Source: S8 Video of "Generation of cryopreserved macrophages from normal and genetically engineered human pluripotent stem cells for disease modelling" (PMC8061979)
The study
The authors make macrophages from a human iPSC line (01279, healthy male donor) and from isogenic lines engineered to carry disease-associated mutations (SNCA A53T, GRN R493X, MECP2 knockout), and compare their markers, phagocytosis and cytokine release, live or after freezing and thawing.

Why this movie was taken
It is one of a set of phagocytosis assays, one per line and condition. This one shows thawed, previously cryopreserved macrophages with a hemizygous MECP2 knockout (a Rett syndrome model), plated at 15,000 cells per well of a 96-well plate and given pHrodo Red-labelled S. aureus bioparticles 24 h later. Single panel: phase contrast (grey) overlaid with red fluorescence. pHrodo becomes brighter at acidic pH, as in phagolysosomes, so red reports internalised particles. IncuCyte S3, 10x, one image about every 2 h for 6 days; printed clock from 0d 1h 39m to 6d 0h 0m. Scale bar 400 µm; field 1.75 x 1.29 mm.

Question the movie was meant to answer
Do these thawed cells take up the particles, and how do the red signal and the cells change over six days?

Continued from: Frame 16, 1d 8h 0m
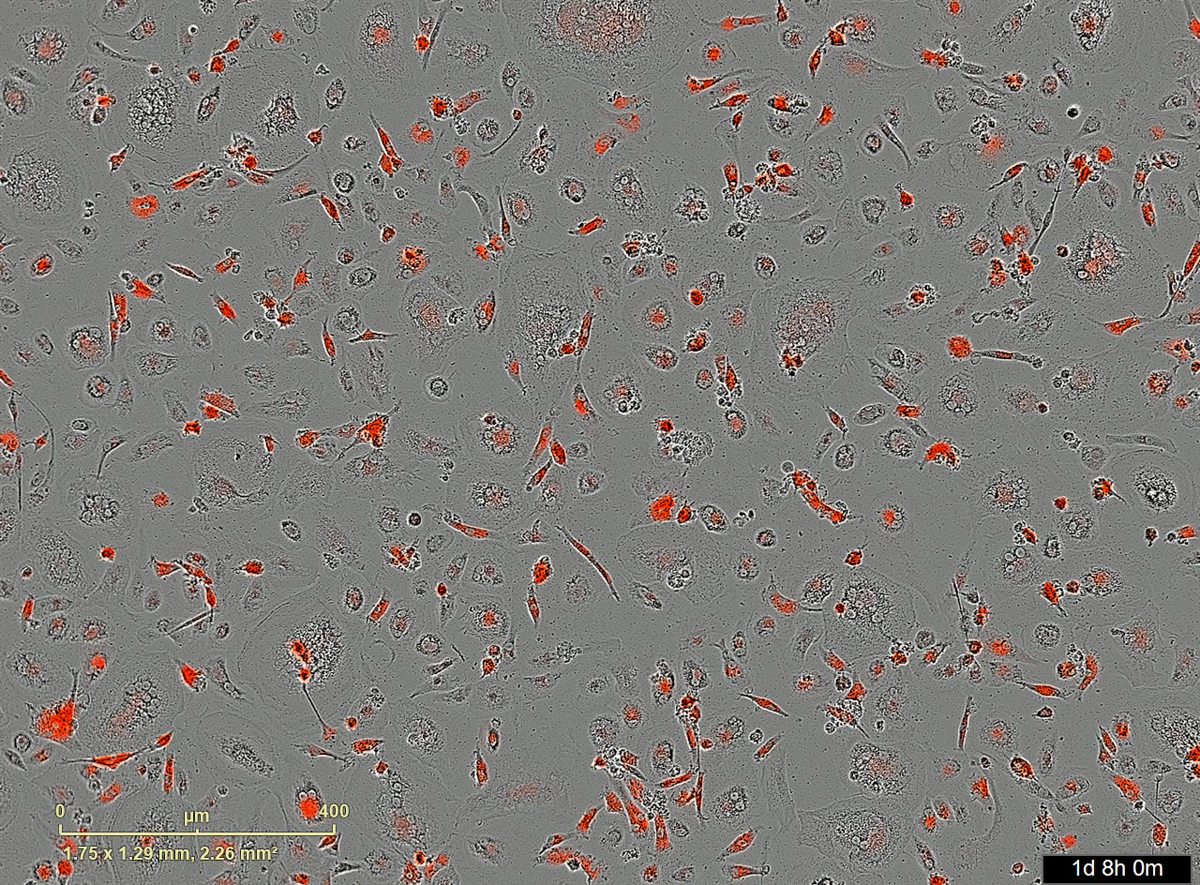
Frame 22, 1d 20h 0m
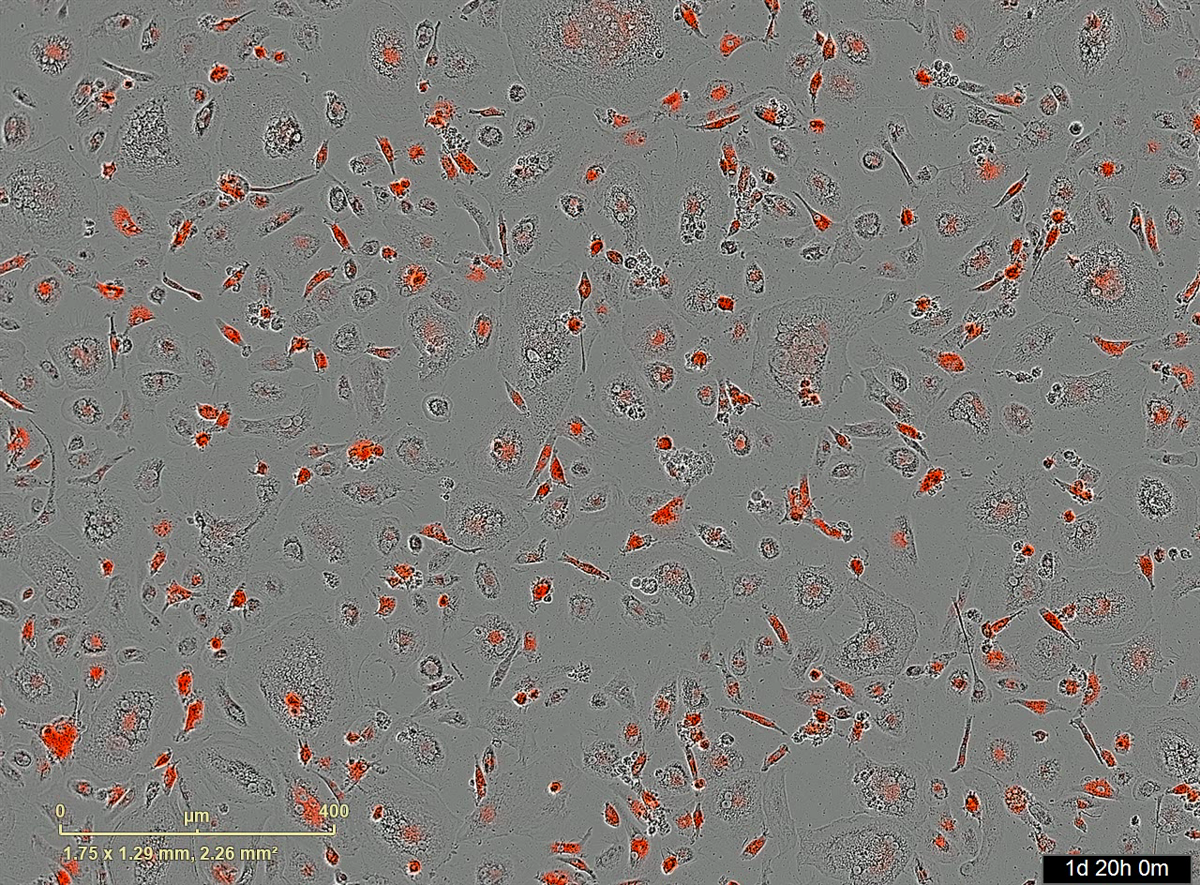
The macrophages keep their acidified load while contacts between them turn over. The pair on the densely granular giant stays end to end until 40 h. By 42 h one loaded body remains on the giant and a cell with a process lies at its margin, most likely the lower partner pulled back along that tether. This fits crawling over the giant better than engulfment of the pair, though the body still there could be above or inside it. Nearby, a linked chain of loaded cells loosens into separate compact cells, so these contacts are also reversible.

A bright, vacuolated cell near the bottom edge flattens and lengthens from about 42 h, and its pHrodo signal spreads out and weakens. Spreading of the same cargo through a thinner body is enough to explain this, without a loss of acidity.

Giants retain acidic signal: the top one stays diffusely positive, and the one near the right edge ends with a stronger centre. The free specks between cells are thinning out, from roughly 1,150 to 800 per square millimetre of bare surface over these 12 h, without a matching rise in pHrodo. Slow scavenging balanced by signal loss could do this, as could detachment of particles. Most cells remain attached.

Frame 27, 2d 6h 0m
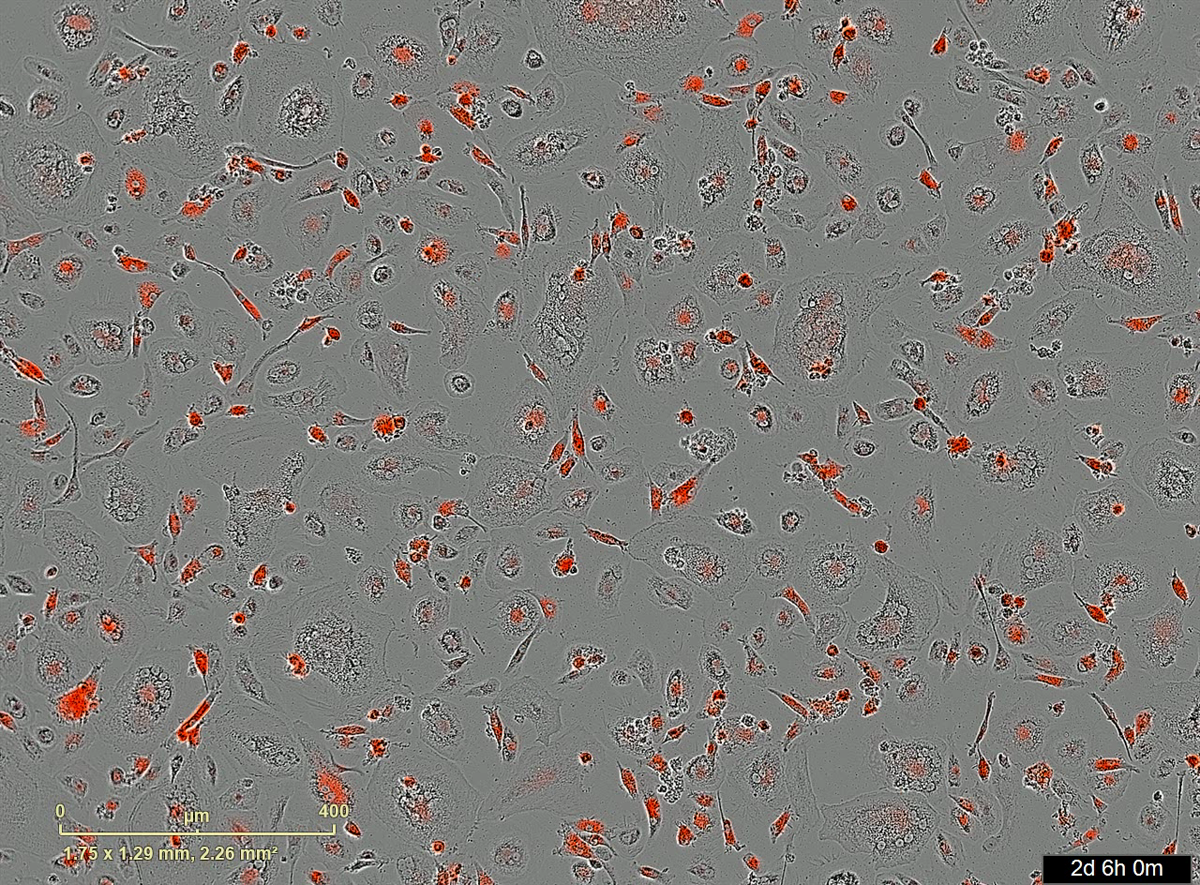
The macrophages stay motile under an acidified load, and a giant's internal vacuole mass contracts and then relaxes. In the large vacuolated giant, densely packed vacuoles draw into a compact mass by 48 h, then spread again by 54 h, while a broad, thin skirt of cytoplasm remains around them. Changing cortical tension and microtubule transport probably reposition these organelles, and the recovery argues against terminal collapse.

A pHrodo-positive body over this giant moves to the lower edge of the vacuole mass by 48 h and then round to its left side by 54 h. Its distinct outline favours a separate macrophage crawling over or under the giant, rather than engulfed cargo. Nearby, two compact loaded neighbours stretch into spindle shapes, and the very bright, spiky cell withdraws its long process, so elongation remains reversible.

Next to the right-edge giant, a loose chain of loaded cells gathers into a tight clump; crowding and rounding could explain its stronger signal. No population-wide brightening or detachment appears.

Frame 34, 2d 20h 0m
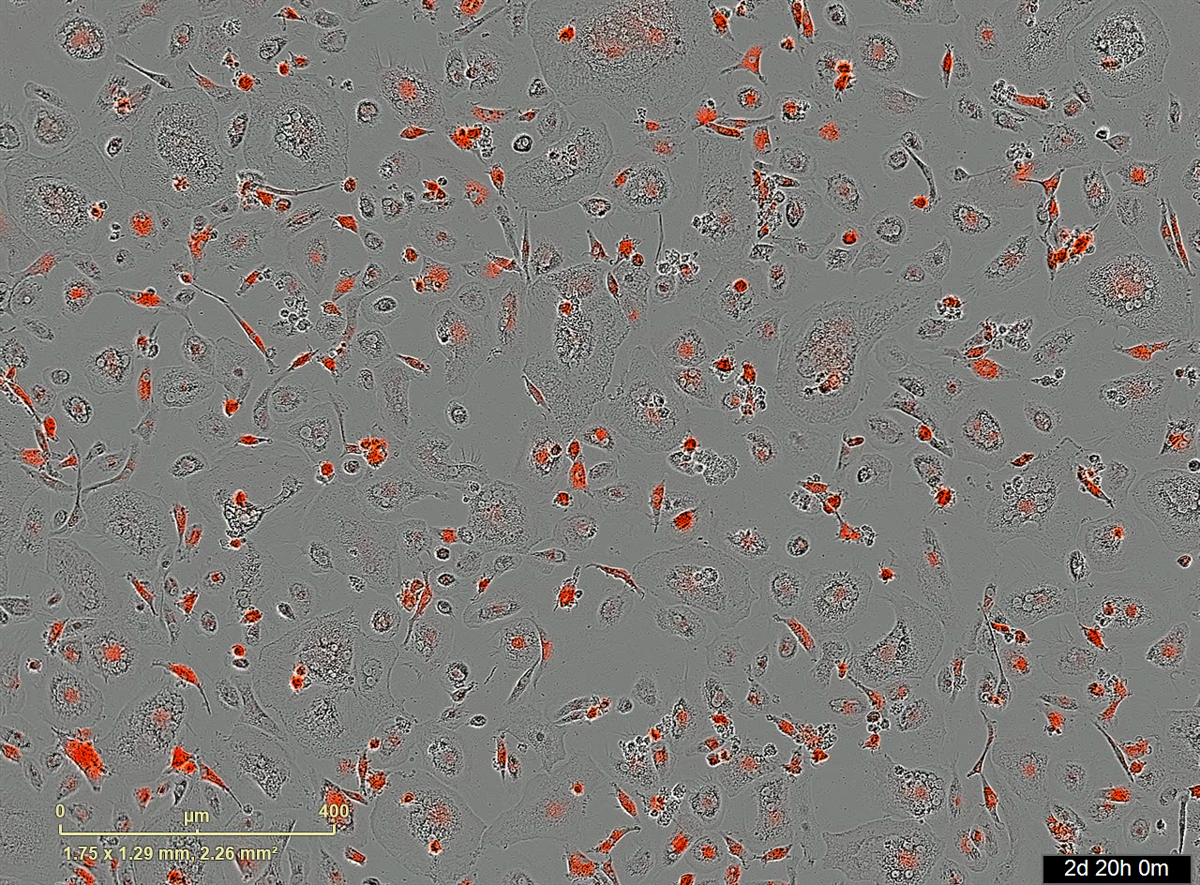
The giants rearrange their organelles out of step with one another, so control is probably local to each cell. In one near the left edge, a branched vacuole mass evens out into a broad, rounded one. In another, lower down, vacuoles draw into a small, dense knot by 58 h and stay gathered to 68 h, with arcs of thin cytoplasm still around them and a granular strip left below. Actomyosin tension and microtubule-based transport could do this, but lasting compaction could also be early injury. Loaded macrophages cluster on the knot and may be feeding there, though no transfer is resolved.

In the giant that recovered by 54 h, the granular area resolves into two masses by 64 h, either overlapping cells parting or one cell's contents dividing. The loaded body keeps shifting around its left side, still fitting a crawling macrophage.

Elsewhere, bundled spindle cells separate. Compact cells stay strongly pHrodo-positive, without population-wide brightening or detachment. The top giant's centre looks stronger mainly because more of it is in view.

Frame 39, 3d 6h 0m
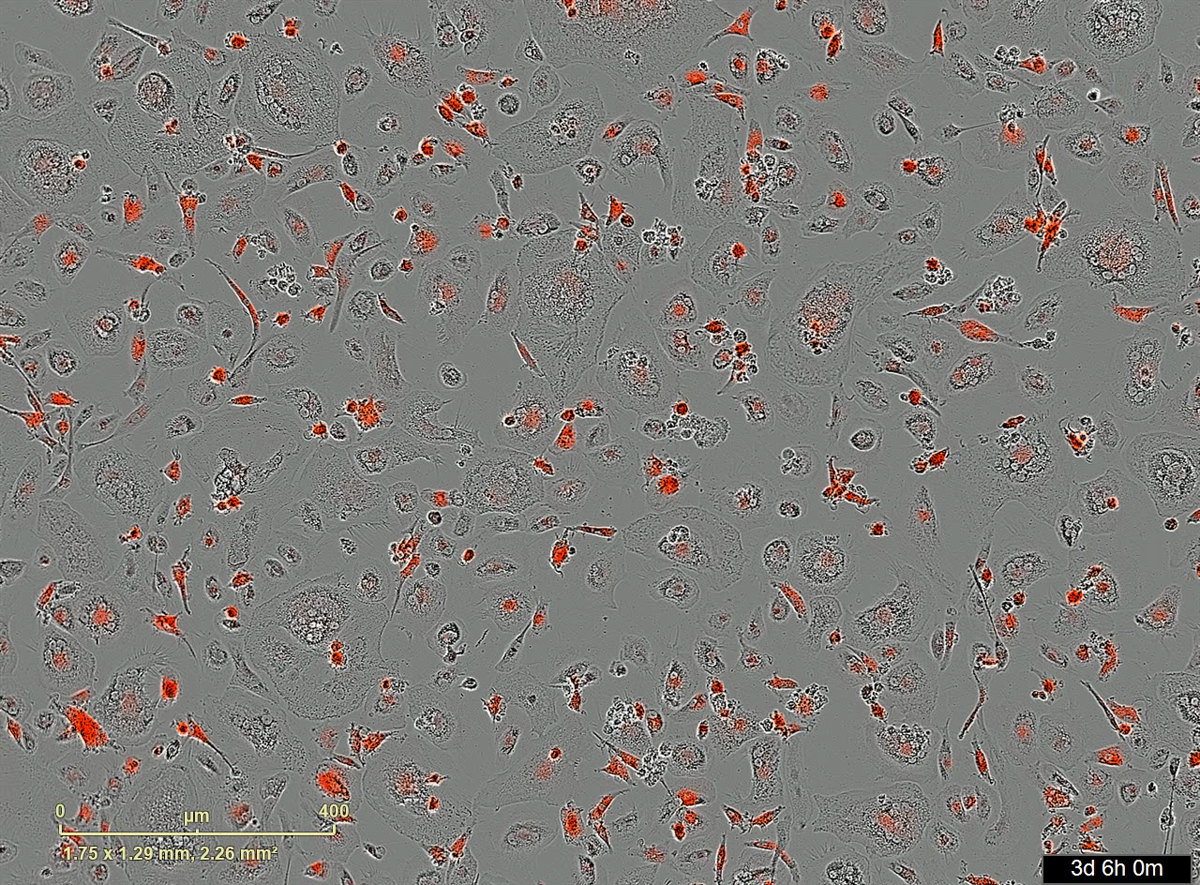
The loaded macrophages keep patrolling over and around the giants, and their cargo leaves with them. At the compacted vacuole knot, a pHrodo-positive body passes from the top across the middle to the foot by 74 h, joining others there. The knot itself does not turn positive, which weakens my suggestion of feeding and favours crawling. It keeps its branched arm and surrounding thin cytoplasm at 78 h, so this is a lasting state without visible lysis; sustained cytoskeletal tension or slow injury could both explain it.

In the giant with two granular masses, a loaded body tracks along the underside of the upper mass from left to right, keeping a distinct outline. A broad skirt now appears to surround both masses, fitting one cell with divided contents, though closely overlapping cells remain possible.

Near the bottom left, a bright cell parts from its elongated partner and moves along a giant's edge. Compact cells stay strongly positive, so acidic cargo persists past three days without population-wide brightening or detachment.

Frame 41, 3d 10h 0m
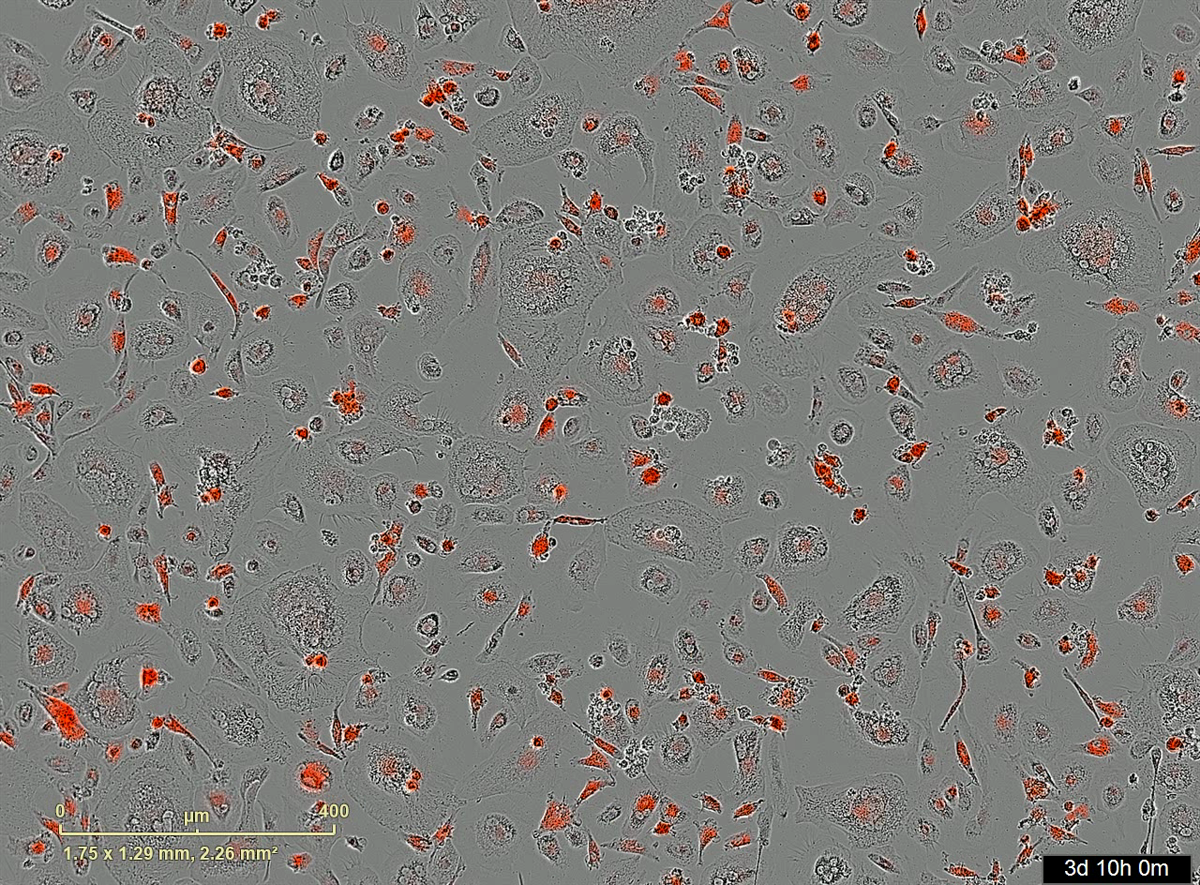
The giants are redistributing their contents while the smaller, loaded macrophages keep changing shape. In the giant with two granular masses, the coarse, clear vacuoles of the upper mass give way by 80 h to a broader, finely granular one, probably as vacuoles shrink, divide or flatten, though a slight focus change could contribute. By 82 h, fine lines fan through the skirt from near its two loaded bodies. These may be cytoskeletal bundles or membrane folds under tension, and the more continuous skirt favours one cell. The loaded bodies turn from stacked to side by side but stay distinct, so engulfment is still not shown.

The compacted knot has largely lost its branched arm by 82 h, yet surrounding thin cytoplasm persists without clear lysis. Beside it, two separate loaded cells come to lie end to end. A bright rounded cell near the bottom flattens into a disc and its pHrodo signal weakens; thinning could explain this without loss of acidity. The very bright spiky cell lengthens again. Acidic cargo otherwise persists without population-wide change.

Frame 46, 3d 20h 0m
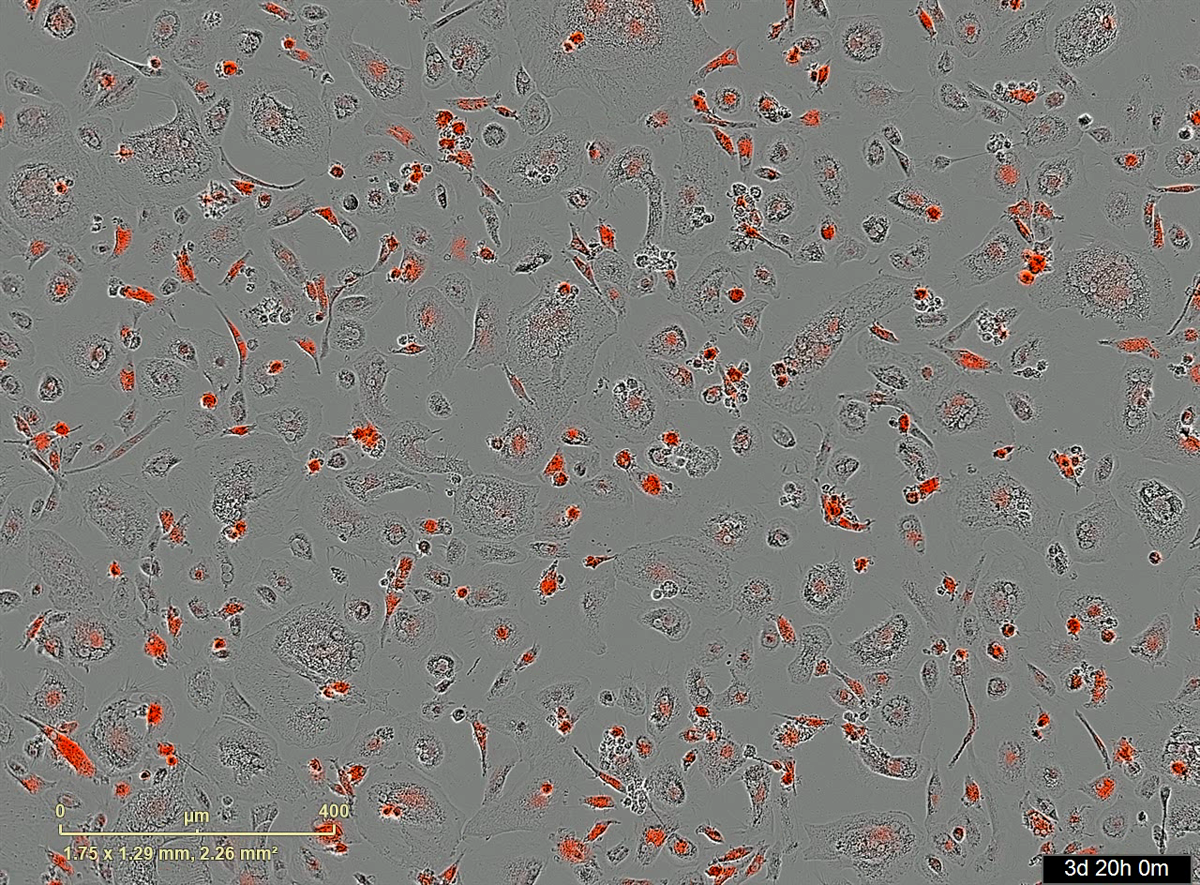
The giants relax and re-extend their organelles, so compaction in at least one was reversible. The dense vacuole knot near the left edge becomes rounder by 88 h, then loosens into a broad granular mass by 92 h, still inside thin surrounding cytoplasm. This makes the slow injury I considered less likely and favours a prolonged but releasable contraction or inward transport of vacuoles. A loaded body stays at its lower margin without the mass becoming strongly pHrodo-positive.

Another giant, right of centre, draws its oval vacuole mass into a long band by 88–90 h. Acidic grains lie along the band at 92 h, and the bright spot formerly at its lower end is less distinct. Its acidic compartments may have been redistributed along microtubules, although a loaded cell moving away could also contribute.

Near the bottom left, a loaded cell loses its long process by 90 h, leaving two compact positive bodies, probably through retraction. Compact cells otherwise keep acidic cargo, without widespread detachment.

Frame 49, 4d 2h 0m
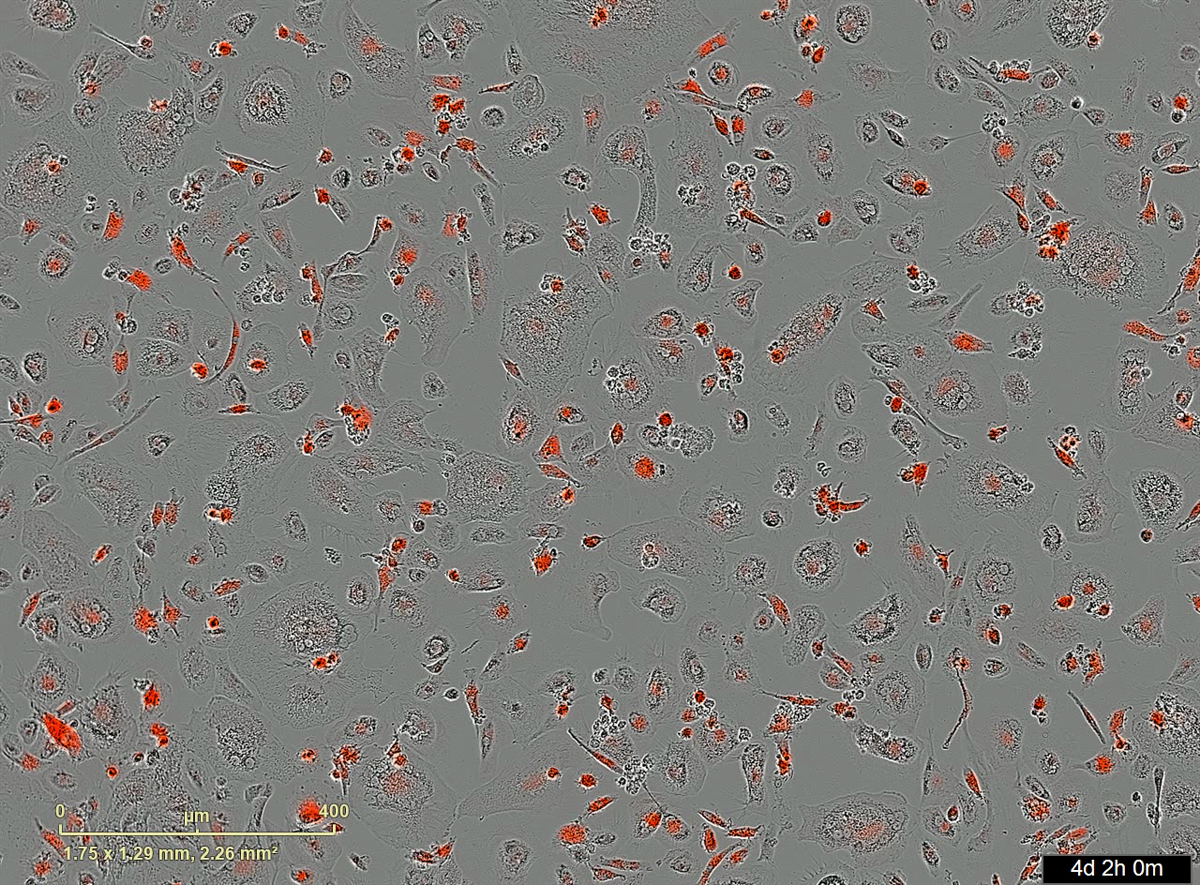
The giants are again moving vacuoles within intact cell bodies. In the left-edge giant, the loosened mass lengthens by 94 h, narrows by 96 h and by 98 h resolves into an upper and a lower mass, with a loaded cell still at its foot. One cell's contents are probably being pulled apart by microtubule transport and cortical tension, though two overlapping cells could look the same. Below it, the large vacuolated giant draws its vacuoles into a rounder, denser cluster by 98 h while its thin skirt persists.

Right of centre, the giant with the long band shortens it and regains a bright body at its lower end. This strengthens the case that a loaded cell comes and goes there, while the grains remaining inside show that the giant probably also holds its own acidic cargo.

The very bright spiky cell keeps its load as it retracts its process, and two tilted loaded neighbours align side by side. Across the population, acidic cargo is slowly waning: pHrodo-positive area at four days is about a fifth below its level at 20 h, too gradual to see between neighbouring images. Most cells are still attached, so dye degradation, weaker acidification or expulsion of cargo explains this better than detachment alone. Specks between cells have also fallen to about a quarter of their 20 h density, so little fresh cargo remains to replace what is lost.

